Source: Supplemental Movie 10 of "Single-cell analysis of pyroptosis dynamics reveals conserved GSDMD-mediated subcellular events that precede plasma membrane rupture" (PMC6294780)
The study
The authors trigger pyroptosis, a lytic form of regulated cell death, in primary mouse bone marrow-derived macrophages through different inflammasomes, and film single cells by spinning disk confocal microscopy to follow their organelles and plasma membrane.

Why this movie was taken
It follows acidic organelles in C57BL/6J (B6) macrophages when the NLRC4 inflammasome is activated with FlaTox (anthrax protective antigen delivering a flagellin fusion protein). Upper panel: mock-treated cell. Lower panel: FlaTox-treated cell. In each, transmitted light (DIC) is on the left and fluorescence on the right. Red: LysoTracker, loaded beforehand, which labels acidic organelles such as lysosomes. Green: Sytox Green in the medium, a DNA dye that enters only cells whose plasma membrane has become permeable. Fluorescence is a maximum intensity projection. One frame every 3 min; the printed clock (read as h:min) runs from 00:00, the start of imaging, to 03:00. Scale bar stated as 10 µm.

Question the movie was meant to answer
Does the LysoTracker signal change in FlaTox-treated cells compared with mock-treated cells, and if so, when relative to any Sytox Green signal?

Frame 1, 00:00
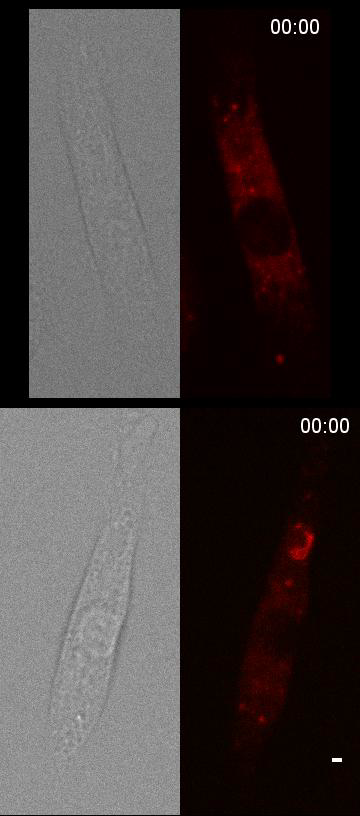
Both macrophages begin intact, with acidic organelles that hold LysoTracker and plasma membranes that exclude Sytox Green. V-ATPase pumps keep endolysosomes acidic, and LysoTracker, a weak base, is protonated and trapped inside. Its signal therefore depends on both the proton gradient and an unbroken organelle membrane, and a loss alone would not tell which had failed.

FlaTox uses the same acidic pathway to get in: as known from other work, protective antigen forms a channel in acidifying endosomes and passes the flagellin fusion into the cytosol. There NAIP5 binds flagellin and assembles NLRC4, which activates caspase-1; caspase-1 cleaves gasdermin D, whose N-terminal fragments form plasma membrane pores. The movie asks whether lysosomes fail too, and whether before or after Sytox reaches the DNA.

Both cells are elongated and spread. In the mock cell, LysoTracker marks scattered puncta over a hazier cytoplasmic signal, probably small vesicles blurred together in the projection, and spares the nucleus. The FlaTox cell has fewer distinct puncta and a bright curved structure toward one end, perhaps a large acidic vacuole or clustered lysosomes. With no earlier frame, this difference cannot be attributed to the toxin. Its nucleus and granular cytoplasm look preserved in DIC, without swelling, so lysis has not begun.

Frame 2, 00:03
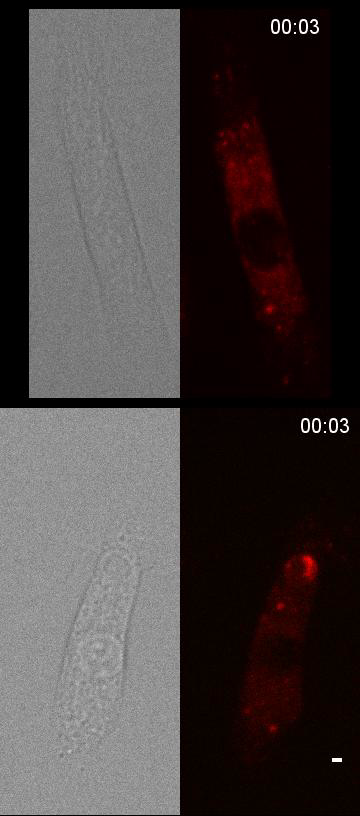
The FlaTox cell is changing shape while its acidic organelles and plasma membrane still hold. Its long, thin process is no longer visible in DIC and the cell body looks shorter and slightly broader, so the process has probably retracted, though a focus shift could hide part of it. Ordinary macrophage motility could do this, as could early cytoskeletal change downstream of caspase-1, and one interval cannot separate them. The nucleus and its nucleolus stand out more sharply, which may also be focus.

LysoTracker remains in puncta and in the bright crescent, which now lies along a round body visible in DIC near that end. This favours lysosomes gathered against a large vacuole, or an acidic rim, over a vacuole filled with acid, since the centre is dim.

In the mock cell, puncta have changed places, consistent with normal lysosome traffic, and overall retention is similar. Neither nucleus shows Sytox, so no permeabilisation to the dye is detectable.

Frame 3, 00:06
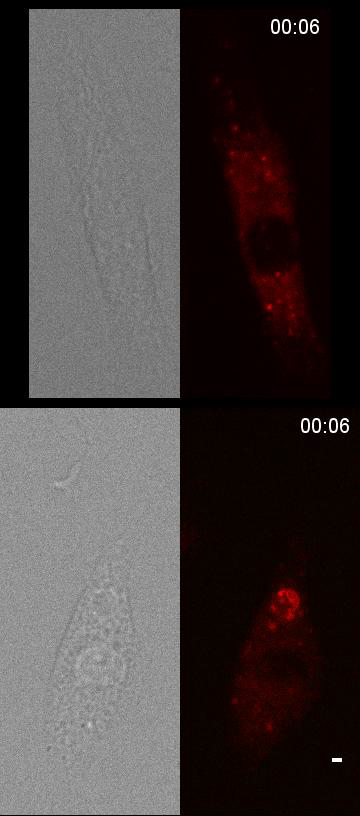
The FlaTox cell is reshaping while its acidic compartment rearranges without emptying. The bright crescent has become a broken ring of several LysoTracker-positive bodies around dim gaps, with smaller puncta beside it. This strengthens the earlier reading of lysosomes clustered against one or more less acidic vacuoles and weakens that of a single vacuole with an acidic rim. The cluster has also moved closer to the nucleus, probably by dynein-driven transport or because the tapered end is drawing in.

The cell body is wider around the nucleus, whose outline looks larger in DIC. Pyroptotic swelling could begin this way, but so could ordinary spreading or a focus change, and no membrane balloon is visible. LysoTracker retention shows that these organelles still hold their proton gradient, and the nucleus still excludes Sytox. Pores too small or too few to detect with Sytox remain possible.

The mock cell's puncta stand out more sharply and have changed places too, so lysosome movement alone is not a sign of NLRC4 activation.

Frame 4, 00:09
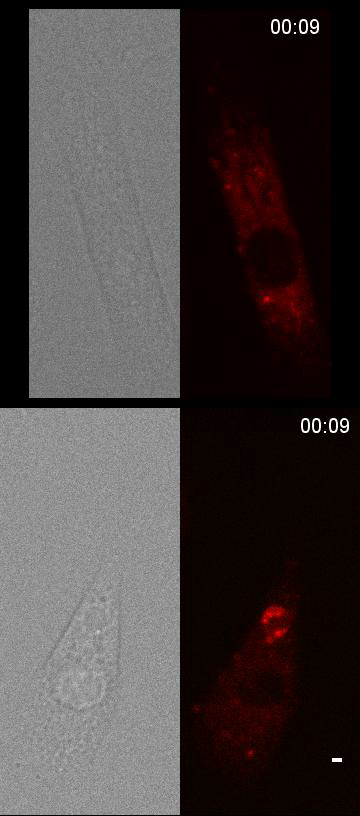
The FlaTox cell is still behaving like a living, motile macrophage, with acidic organelles and plasma membrane both intact. Its body has become wedge-shaped, tapering at the vacuole end and broadening beyond the nucleus, as if the tapered end were a trailing rear and the broad end were spreading. The nucleus and LysoTracker-positive cluster have shifted together toward the broad end, with little change in the distance between them. Whole-cell movement therefore explains this step better than dynein transport. Stage drift may contribute, since the mock cell's nucleus shifts the same way, but drift would not change cell shape.

The broken ring has opened into two bright arcs around a dim centre, again fitting separate acidic bodies rearranging around a less acidic vacuole. They remain bright, so there is no sign of proton or dye loss. The nucleus has not clearly enlarged further, which weakens the case for early swelling, and Sytox is still absent. The mock cell also keeps its LysoTracker and excludes Sytox as its puncta rearrange.

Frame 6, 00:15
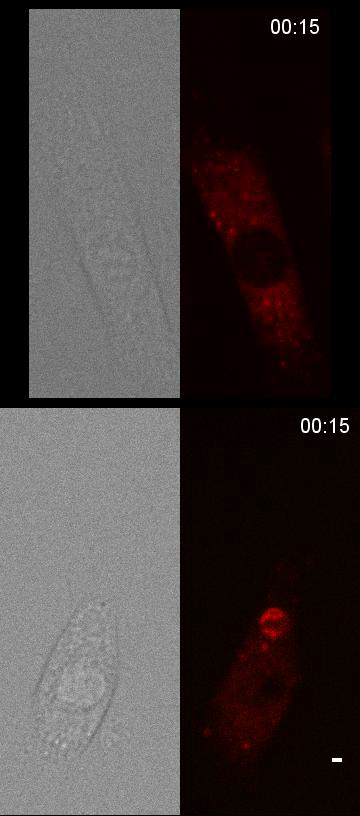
The FlaTox cell is drawing in its margins and becoming more compact, while its acidic organelles and plasma membrane remain intact. The wedge has become a smoother oval: the granular region beyond the nucleus has narrowed and the tapered end is blunter, with sharper cell edges in DIC. This corrects my suggestion that the broad end was spreading. Actomyosin contraction or loss of adhesion could probably produce this, and the smaller LysoTracker-free area over the nucleus fits cytoplasm thickening around it, though focus also shifts. There is still no ballooning.

The LysoTracker arcs have closed into a compact, nearly complete ring with a band across it, around a round body that was distinct in DIC at 00:12. One vacuole lined by acidic bodies, or with an acidic rim, is therefore plausible again. Its bright signal argues against lysosomal failure.

The mock cell's far LysoTracker-labelled end also shortens, and puncta gather beside its nucleus, so retraction alone is not pyroptosis-specific. Neither nucleus shows Sytox.

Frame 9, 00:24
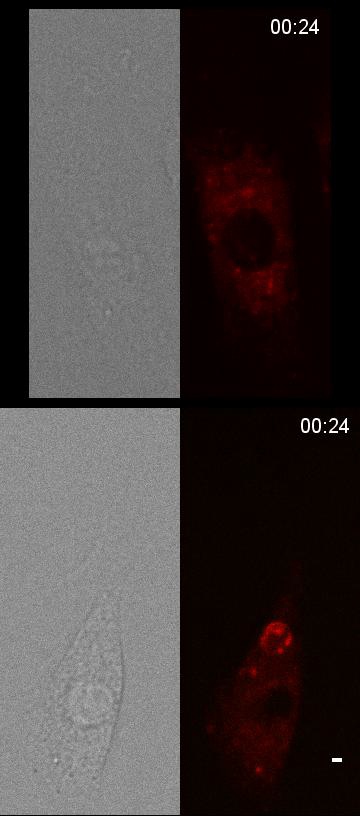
The FlaTox cell has reversed its compaction and spread again, so it is still adjusting adhesion and shape like a living macrophage. Its blunt end has drawn out into a narrow taper, and granular cytoplasm extends further beyond the nucleus. This weakens my reading of contraction as a step towards death; protrusion and retraction probably alternate. The LysoTracker-free nuclear area has widened again, as expected if the cytoplasm over the nucleus thins.

The acidic cluster has passed from two thick arcs to a beaded rim around a clearer, dim centre. Discrete bodies changing position along the rim favour lysosomes docked on, or perhaps fusing with, a less acidic vacuole. The rim and separate puncta remain bright, so acidity and organelle membranes are holding.

The mock cell has become shorter and broader, with hazier LysoTracker signal, partly perhaps from defocus since its DIC edges fade. Shape change of this size is therefore not FlaTox-specific. Both nuclei still exclude Sytox.

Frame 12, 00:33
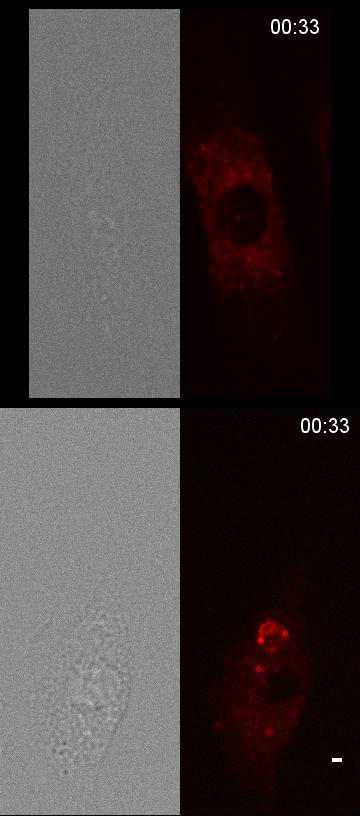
The FlaTox cell has begun to draw in again, mostly in the last three minutes, with its acidic organelles still charged and its plasma membrane still excluding Sytox. The granular end beyond the nucleus is shorter, the taper is blunter, and the body bulges on the side nearest the nucleus. Its sharp DIC edge has softened and its cytoplasm looks coarser, perhaps because the cell is thickening, though defocus could do the same. Early cytoskeletal change or swelling is possible, but the cell has already reversed one such contraction, and no balloon is visible.

The beaded rim has separated into distinct bright bodies and a cap, which now encloses a small dim space of its own. This strengthens the case for individual lysosomes docked around more than one less acidic vacuole. Their continued brightness argues against proton leak or rupture.

The mock cell's puncta keep rearranging around an unstained nucleus. So 33 minutes into imaging, neither cell shows LysoTracker loss or detectable Sytox entry.

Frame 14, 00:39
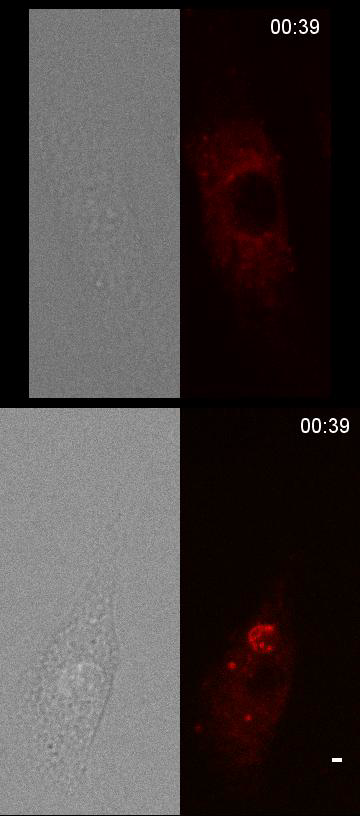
The FlaTox cell has reversed its contraction a second time, so it still controls its shape as a living macrophage does. Its taper has drawn out again and granular cytoplasm reaches further beyond the nucleus. The sharp edge and clear nuclear outline returned within three minutes, so the softening and coarse texture I noted at 00:33 were probably mostly focus, not early swelling.

The nucleus and acidic cluster have moved closer together. The cluster passed through a compact, lobed form and is now a C-shaped rim with small LysoTracker-positive bodies projecting inward and dim gaps between them. This again fits lysosomes packed around less acidic vacuoles, though a projection cannot show whether they are docked or fused. Three separate puncta can be followed throughout without fading, so individual organelles are keeping their acidity and membrane integrity.

In the mock cell, the nucleus now lies nearer one margin and LysoTracker signal is hazier, with fewer distinct puncta, perhaps from defocus. Neither nucleus shows Sytox.

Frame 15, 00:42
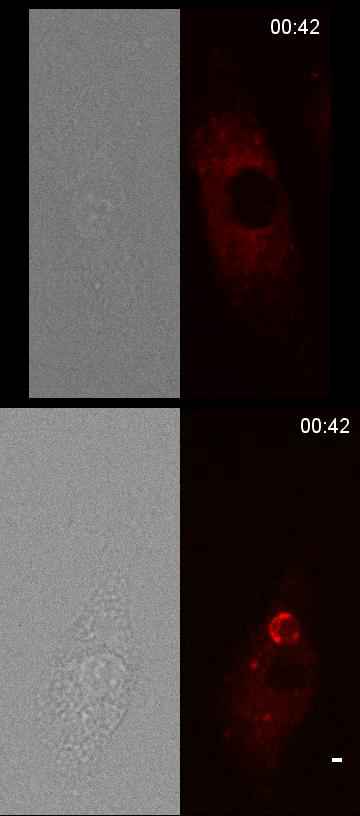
The acidic cluster in the FlaTox cell has tidied into a nearly closed, smoother ring, with no sign that its membranes are failing. The bodies that projected inward at 00:39 are no longer distinct, and LysoTracker now forms one thick arc and a separate bright spot around a dim centre. Lysosomes could have flattened against a single less acidic vacuole or fused with one another along its surface, although rotation or refocusing would look similar. This brings back the single-vacuole reading and weakens my case for several vacuoles.

The nucleus, ring and neighbouring puncta moved sideways by similar amounts, so the whole cell was displaced, by migration or stage drift, rather than the organelles being transported individually. The taper looks blunter and the granular texture coarser in DIC, but both have reversed before. The three followed puncta persist, and their slight dimming is within what focus can cause.

The mock cell keeps its hazy LysoTracker signal, and its nucleus is more sharply outlined. Both nuclei still exclude Sytox.

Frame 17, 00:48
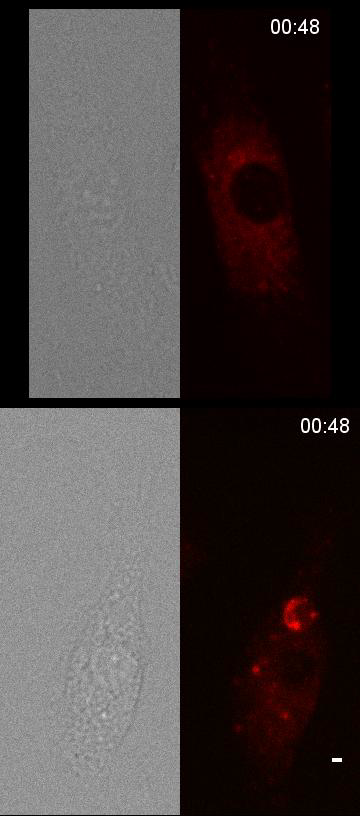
The FlaTox cell has lengthened and slimmed again, reversing the blunting at 00:42, so its cytoskeleton and adhesions are still working. Its taper reaches further in DIC, and the acidic ring has moved slightly away from the nucleus in that direction, as elongation would carry it. One followed punctum beside the nucleus lagged behind the ring and the other two, so displacement of the whole cell does not explain all the movement; individual traffic or local cytoplasmic flow probably contributes.

LysoTracker-positive bodies briefly appeared within the ring, which then opened into a C with a separate spot on its open side, at nearly constant overall size. The simplest reading is one less acidic vacuole with lysosomes sliding over it: in a projection, those on its upper or lower face appear inside. The open side is therefore not evidence of rupture, especially as the arc stays bright and the three puncta persist, no dimmer than before.

The mock cell keeps its LysoTracker while its signal grows more compact around the nucleus. Neither nucleus shows Sytox.

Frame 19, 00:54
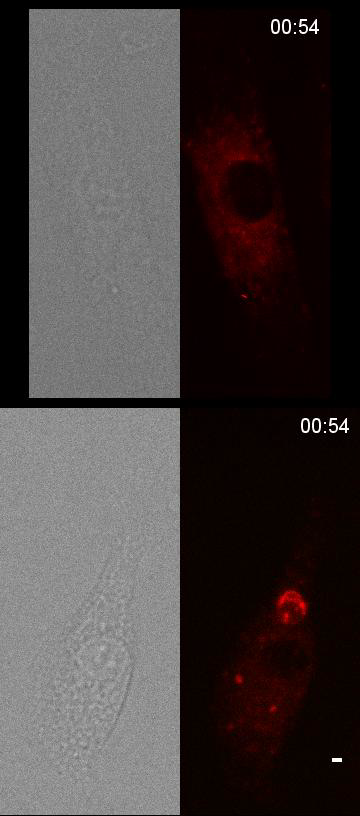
The FlaTox cell is still spreading and moving its organelles like a living macrophage. In DIC its taper has sharpened and granular cytoplasm has broadened beyond the nucleus, while the acidic ring has kept much the same distance from the nucleus.

The bright LysoTracker arc has swung about a quarter turn in six minutes, so that its open side now faces the nucleus, and a separate acidic body appears to have moved round in the same direction. Coordinated turning favours a vacuole rotating with lysosomes attached, or with an uneven acidic rim, over the independent sliding I proposed at 00:48, although bodies could exchange identity between frames. Motors pulling on one side could probably turn it.

Two of the three followed puncta drew closer along the cell's long axis, moving in opposite directions relative to each other, so individual traffic continues. All three persist and the arc stays bright, so there is no sign of lysosomal failure.

The mock cell's far end has narrowed as it keeps its LysoTracker. Neither nucleus shows Sytox.

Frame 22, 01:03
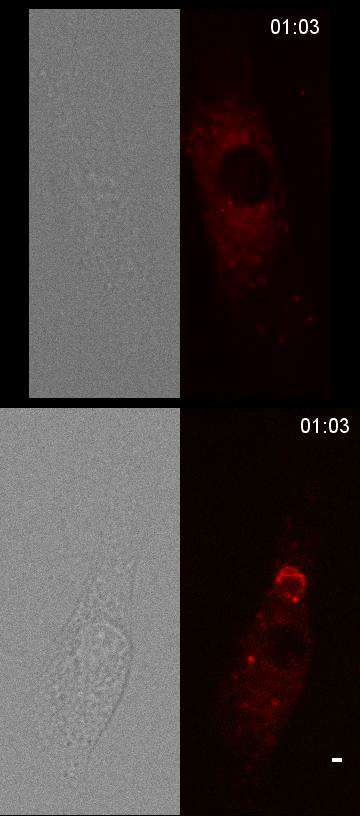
The FlaTox cell has slimmed slightly and is still moving its acidic organelles, with lysosomes and plasma membrane both holding an hour into imaging. As the body narrowed, the acidic ring moved gradually further from the nucleus toward the taper, and the three followed puncta shifted by unequal amounts. Both nuclei also moved the same way, so stage drift explains part of this, but not the changing spacing.

The bright cap stayed on the side away from the nucleus while a smaller LysoTracker-positive body apparently shifted across the open side. That weakens my 00:54 case for a rotating vacuole and again allows individual lysosomes to slide over it. A bright band now separates a thin dim gap beneath the cap from the larger dim centre, reviving the reading of more than one less acidic compartment, though overlap in projection could mimic it.

Faint puncta have become visible beside the FlaTox nucleus and at the mock cell's far end, probably through traffic or refocusing. Neither nucleus shows Sytox.

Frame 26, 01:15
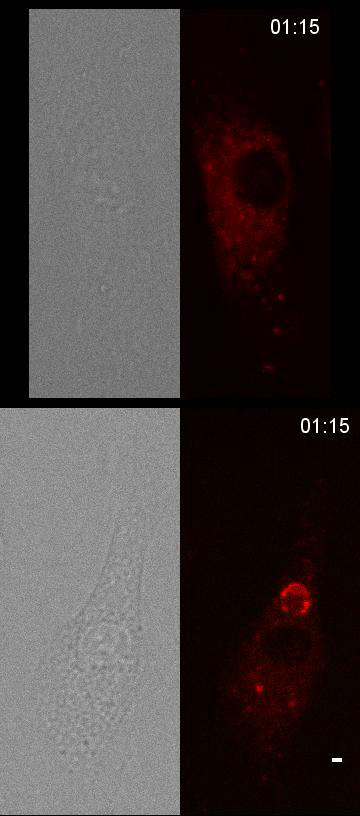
The FlaTox cell is extending its taper and moving its acidic organelles independently, so 75 minutes into imaging its cytoskeleton, lysosomes and plasma membrane still work. The taper lengthened markedly in DIC, yet after 01:06 the acidic ring moved back toward the nucleus. The brightest followed punctum moved the opposite way along the cell, away from the nucleus, mostly between 01:06 and 01:12, while another kept nearly the same distance from it. Elongation alone, my 00:48 explanation for ring movement, cannot produce this pattern; dynein-driven transport or local cytoplasmic flow probably contributes.

The ring stretched into an oval at 01:06 and rounded again, suggesting a deformable vacuole squeezed in the taper, though tilt could mimic it. The band inside came and went as bright bodies shifted around the rim, favouring overlapping lysosomes over a stable second compartment. The fainter puncta have dimmed slightly, but the rim and brightest punctum have not, so there is no general LysoTracker loss.

The mock cell likewise redistributes its puncta, and neither nucleus shows Sytox.

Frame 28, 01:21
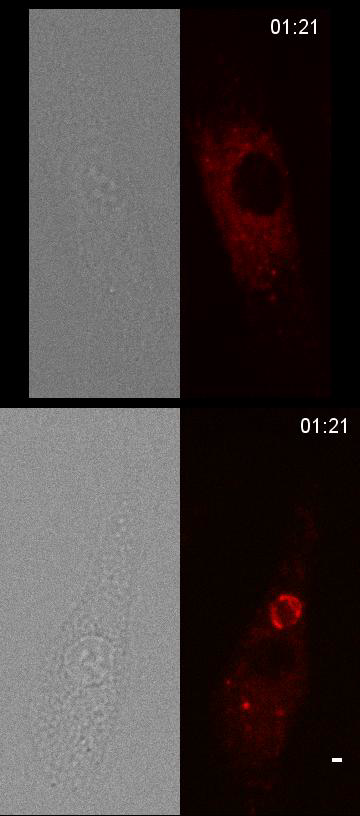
The FlaTox cell is shifting its contents away from its taper, with its acidic organelles and plasma membrane still holding at 81 minutes. The nucleus, acidic ring and brightest punctum moved together, mostly by 01:18, and kept nearly the same spacing, so the independent movement seen before 01:15 has largely paused. The mock nucleus moved much less. The mock cell was presumably kept in separate medium without the toxin, so it is only an imperfect reference for stage drift; but the two nuclei shared much of their displacement along this axis during the first hour, so their divergence now favours real movement of the FlaTox cell.

One LysoTracker-positive punctum is an exception: after becoming distinct beside the nucleus, it travelled along the cell margin away from the taper within three minutes, probably on microtubules. The ring became compact and beaded, then widened into two arcs, fitting lysosomes rearranging over a deformable vacuole. It stayed bright, so neither proton leak nor rupture is apparent. The softer DIC edges resemble earlier reversible focus changes, and no balloon is visible.

In the mock cell, the outlying puncta drew toward the cell body, by retrograde transport or tail retraction. Neither nucleus shows Sytox.

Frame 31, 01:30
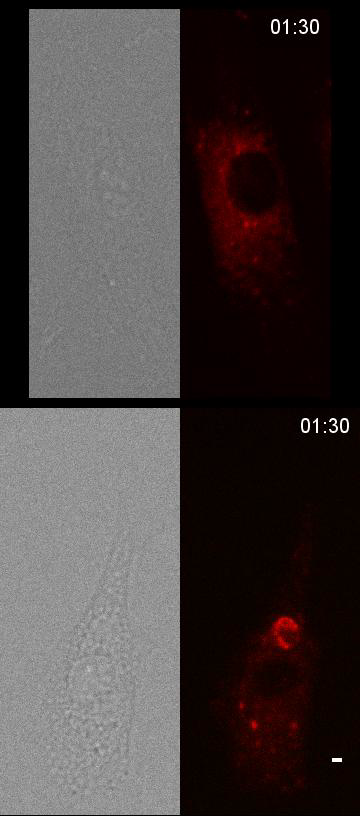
The FlaTox cell is still shifting its contents away from the taper, and at 90 minutes its lysosomes and plasma membrane both hold. Nucleus, acidic ring and the three puncta moved toward the broad end by broadly similar amounts while the mock nucleus stayed almost still, strengthening the case against stage drift. The taper narrowed into a thin tail, as expected of a trailing rear. However, the broad end did not clearly advance to match, so rear contraction pushing nucleus and cytoplasm forward fits better than the whole-cell shift I proposed at 01:21. The coarser granular texture in DIC could mean thickening cytoplasm or focus; no balloon is visible.

The ring became compact, then lobed with LysoTracker-positive bodies inside, then a slightly smaller C with a dim centre. This again fits lysosomes passing over a deformable vacuole, and its brightness argues against proton leak or rupture.

In the mock cell, outlying puncta appear and disappear while the perinuclear ones sharpen, through traffic or focus. Neither nucleus shows Sytox.

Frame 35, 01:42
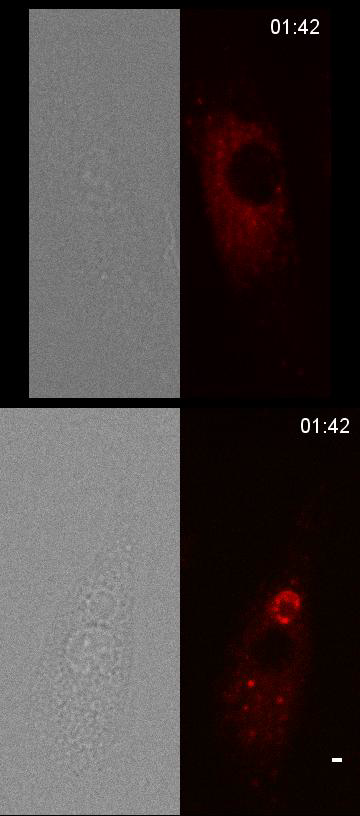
The FlaTox cell has reversed the shift I described up to 01:30: nucleus, acidic ring and one punctum moved back toward the taper by similar amounts, mostly by 01:39. The mock nucleus moved the same way but much less, so drift probably explains only part of this. The broad end also drew in slightly. This weakens my view of the taper as a trailing rear in steady migration; alternating contraction and protrusion fits better.

The brightest punctum moved further, closing on the nucleus mostly by 01:33, probably by motor transport. Its smaller neighbour became indistinct only at 01:42; traffic, focus or loss of acidity could explain that.

A round body is now sharp in DIC where the ring lies, strengthening the case for one main vacuole. LysoTracker-positive bodies rearranged around it before the ring nearly closed, still bright. The cell's nuclear outline is clearer, without ballooning.

The mock cell's signal is hazier and more compact. At 102 minutes, neither nucleus shows Sytox.

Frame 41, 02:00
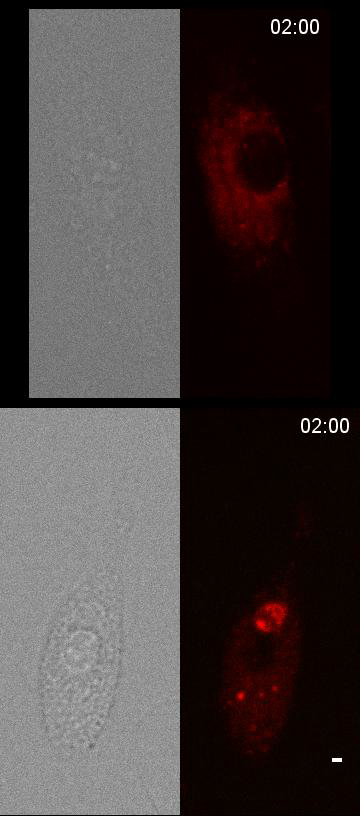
The FlaTox cell is compacting, mostly since 01:54, with its acidic organelles still charged and its plasma membrane excluding Sytox at two hours. Its taper thinned to a fine tail and then largely withdrew, while the body became a smooth, sharp-edged oval in DIC. Actomyosin contraction with loss of adhesion probably drives this. The LysoTracker-free area over the nucleus shrank markedly in the last interval, as expected if cytoplasm thickens around it, though the nucleus may also be contracting. A similar compaction reversed after 00:15, so this is not yet evidence of pyroptosis, and there is no balloon.

The ring closed around 01:51, then became two bright lobes across a dim gap as acidic bodies rearranged. The brightest punctum persists, and its small neighbour is visible again, so the loss I noted at 01:42 was probably traffic or focus, not failed acidity.

The mock cell also shortens and loses sight of outlying puncta, so retraction alone remains nonspecific. Its nucleus is Sytox-free too.

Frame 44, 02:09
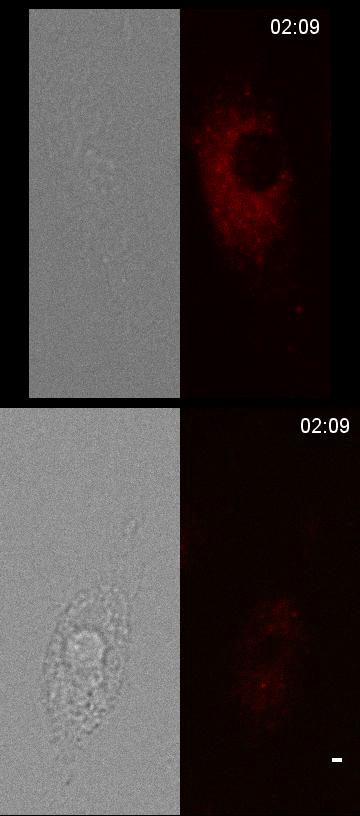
The FlaTox cell's acidic organelles have abruptly lost most of their LysoTracker, while its nucleus still excludes Sytox: lysosomal failure precedes detectable plasma membrane permeability to this dye. Loss is staggered. The brightest punctum was lost by 02:06, when the ring was still bright, then the ring vanished within three minutes, leaving only faint puncta. The nucleus stays sharp in DIC and the mock cell keeps its signal, so defocus or bleaching is unlikely.

Either the proton gradient collapsed or lysosomal membranes broke. Gasdermin D pores in lysosomes, or ion imbalance and ATP loss after early plasma membrane pores, could do this; pores too few to reveal with Sytox are not excluded. The cytoplasmic haze also fell, so released dye did not visibly accumulate in the cytosol; it may have diluted or leaked out.

The cell has not re-spread; its margin is ragged and its cytoplasm coarser, with fine strands probably left by retraction. The compaction at 02:00 may therefore have been an early step towards pyroptosis, though no balloon is visible.

